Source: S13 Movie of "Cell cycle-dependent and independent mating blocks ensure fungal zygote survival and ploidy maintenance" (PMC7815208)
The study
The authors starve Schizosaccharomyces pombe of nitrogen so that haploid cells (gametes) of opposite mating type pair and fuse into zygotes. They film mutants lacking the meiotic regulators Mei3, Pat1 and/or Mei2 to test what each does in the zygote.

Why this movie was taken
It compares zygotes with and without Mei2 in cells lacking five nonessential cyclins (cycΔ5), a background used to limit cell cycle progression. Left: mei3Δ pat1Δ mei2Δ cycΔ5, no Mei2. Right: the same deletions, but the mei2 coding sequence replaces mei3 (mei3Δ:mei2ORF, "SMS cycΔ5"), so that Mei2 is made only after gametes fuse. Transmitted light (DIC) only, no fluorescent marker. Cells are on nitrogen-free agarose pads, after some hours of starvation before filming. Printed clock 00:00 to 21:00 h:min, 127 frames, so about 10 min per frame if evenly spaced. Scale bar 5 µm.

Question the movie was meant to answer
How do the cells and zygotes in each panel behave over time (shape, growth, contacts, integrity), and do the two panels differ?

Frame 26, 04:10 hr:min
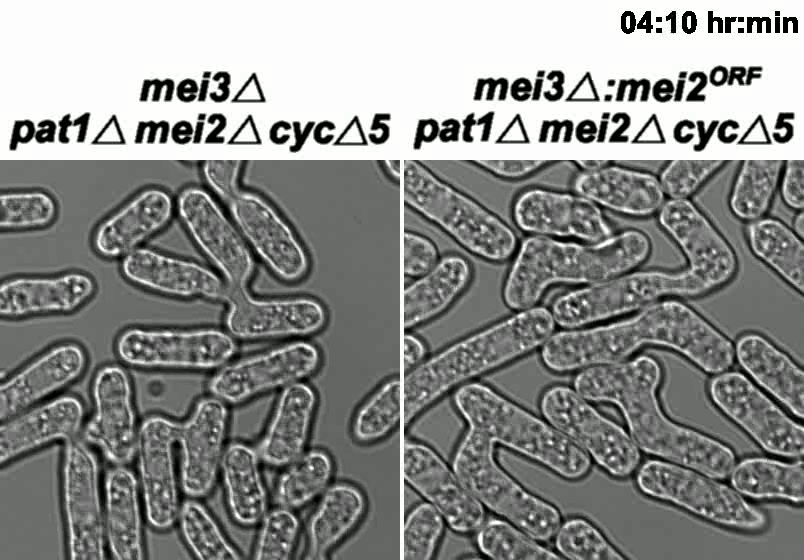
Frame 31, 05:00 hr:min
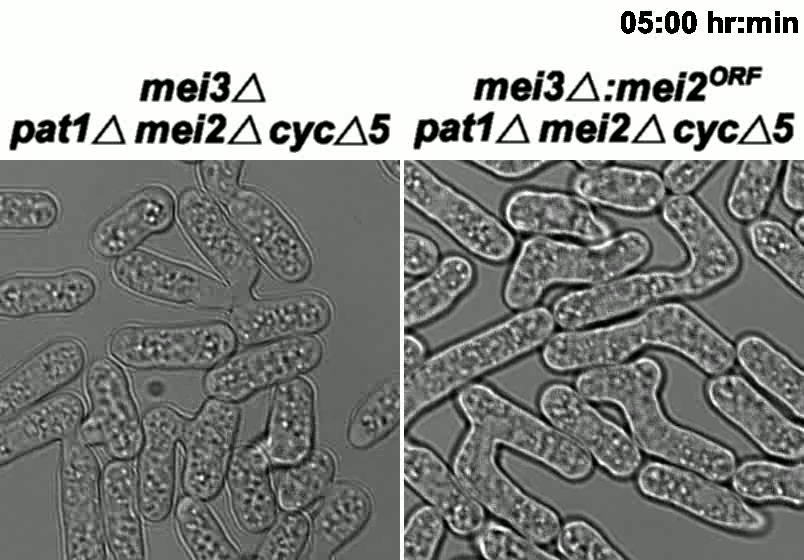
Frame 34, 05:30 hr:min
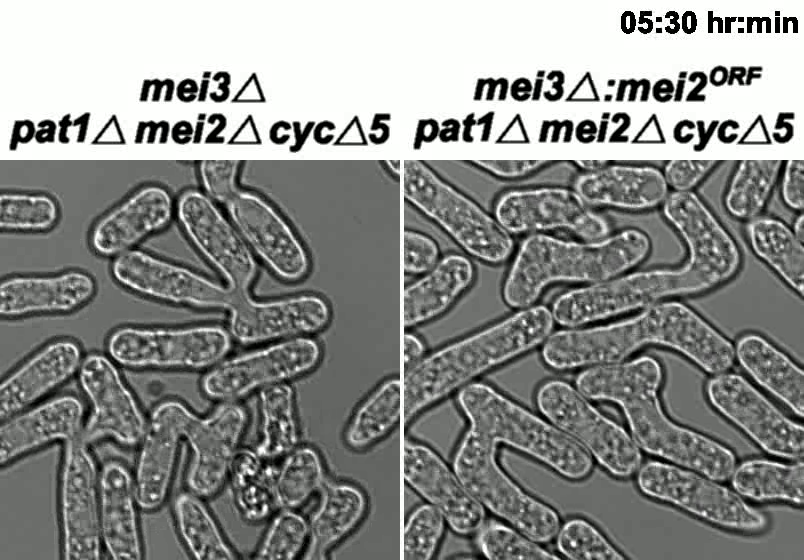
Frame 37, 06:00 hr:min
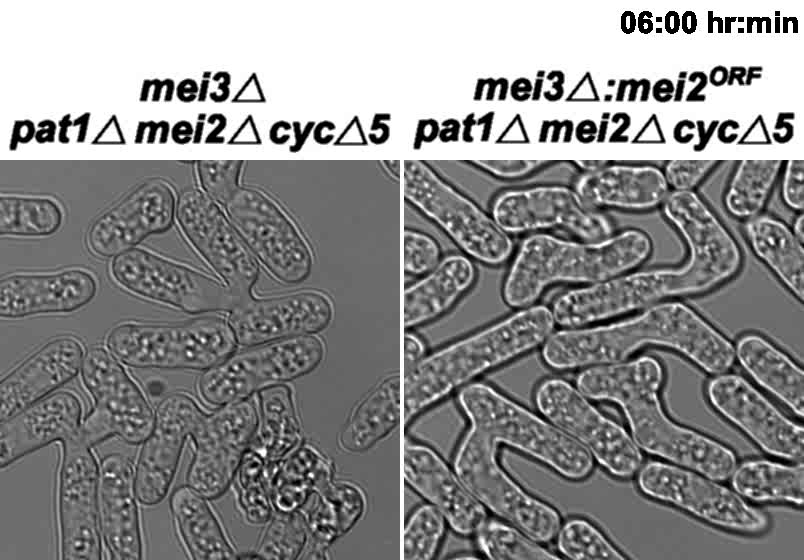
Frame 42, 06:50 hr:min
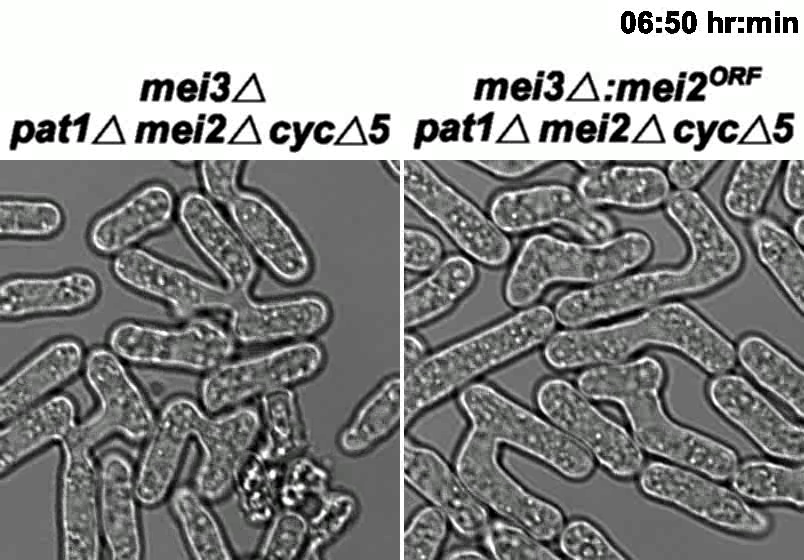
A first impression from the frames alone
A zygote without Mei2 grows into a probable five-cell branched syncytium, then dies as a unit. Frames: two cells join by about 03:30. A third tip opens into the neck by 05:00. A fourth bridge loses its cross-wall from about 08:50 and a fifth by about 10:30. From 12:20 all five arms contract, while touching outsiders stay full. Inference: fusion does not end gamete behaviour here, and joining five bodies exposes all of them to one breach. Shared collapse supports shared cytoplasm better than lost wall lines alone do.

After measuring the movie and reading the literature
Five joined yeast cells collapse together
In fission yeast lacking the regulator Mei2, one mated pair kept joining neighbours until five cell bodies formed a branched structure, and about one and a half to two hours after the last join all five began to collapse within one 10-minute frame interval while live cells touching them did not.

The tests that would decide this, cytosolic dye exchange or a membrane marker at each junction, cannot be run on a DIC-only movie. What follows is one five-body group, with shared cytoplasm and cause of death inferred.

When two fission yeast gametes fuse, the zygote normally stops mating. In the left panel, without Mei3, Pat1, Mei2 and five cyclins, one pair went on. A and B share a neck by frames 20-22, and C opens into it by about frame 30. Two projections then grow from joined bodies: one from C reaches D, one from B reaches E. Their cross-lines fade by frames 56 and 63-66. At frame 70 both bridges look open, though a short mark sat beside D's neck at frame 65.

At frame 74 all five are full. Four of five start to narrow between frames 74 and 75, with A and E clear only by 76; the fifth, B, gives no usable width but turns granular in that interval. Some measures disagree in detail: A's texture lags, and D turns granular 20-30 minutes late. A narrow neck would explain D, but so would a closed membrane. Three of three touching outsiders are spared then, and frames 71-84 are in focus.

In the same panel, 3 of 3 joined groups that I followed collapsed together, including a measured three-body group at frames 63-64. S14 adds two pairs by eye, but also a possible counterexample: a neighbour of the second pair stays full, and its fusion to that pair is unresolved. Joining is not itself fatal, since S12's three-body zygote lasts 24 hours. No second five-body group was found.

The best explanation is serial refertilization into one cytoplasm (about 80%) that lost turgor through one breach (about 65%). No breach was seen. That a fusion attempt driven by Fus1 opened the wall is carried over from the paper's test in mei3Δ mei2Δ zygotes.

Most of this is in the paper. Fig 7A shows this field and outlines the same five cells as a refertilization; Fig 7B gives 33.95% refertilization without Mei2 and 3.85% with it. In the text read I found neither the number of bodies nor their shared collapse. The figure stops at 680 minutes, an hour earlier, and Methods score only the first event. S6 Fig was not opened. What remains new is small: one counted five-body case, its joint collapse, and the reminder that death after refertilization goes uncounted.

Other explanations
1. Four bodies share cytoplasm; D is closed by a membrane and dies secondarily. About 12%. For: late granularity, mark at frame 65. Against: D narrows from frame 75, 45 to 40 px, and its neck looks open at frame 70.

2. Walls joined but membranes separate at more than one junction, with death spread by local spill or mechanical disturbance. About 5%. Against: 3 of 3 touching outsiders spared, and earlier lysis beside E at frames 32-44 did not kill it. Not excluded, because membranes are not visible.

3. Independent coincident deaths in a dying field. About 2%. Against: deaths I timed run from about frame 31 to 91.

4. Focus, drift or splicing artefact. Under 1%. Frames 71-84 are in focus and neighbours do not change.

A separate rival for the trigger, given shared cytoplasm: whole-cell failure (starvation, metabolic death) instead of a wall breach. Not excluded.

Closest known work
Nearest: PMC7815208 (source, opened). Same: refertilization and lysis without Mei3 and Mei2, both suppressed by Mei2, and this very group outlined. Left as new: one group counted as five bodies, and its members collapsing within one frame interval after refertilization, a stage the first-event scoring does not count.

The authors' earlier refertilization report (reference 4 of the source) was not found as open text, so I cannot say whether it shows larger groups.

PMC9671092 (opened by keyword passages). Same: lysis of S. pombe mating pairs from imprecise wall digestion. Differs: fus1 alleles, pairs that fail to fuse, no multi-cell zygotes.

PMC5409535 (listing only, a check, not opened): screen of S. pombe mating morphology. PMC12561907 (listing only, a check, not opened): integrity during Neurospora cell fusion.

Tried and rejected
Fixed-box texture alone: it detects the known K/L/M collapse (22-37 to 55-64 within two frames) but mixes in moving walls, and A's value lags, so kymographs were preferred. Automatic widths for F, G and for B after contraction were rejected as unreliable. No breach site could be found. S14's bent tube was not counted as a larger group because a line may remain at its contact with the central cell. The coincidence simulation was dropped as evidence: small by-eye pool, chosen after the fact.

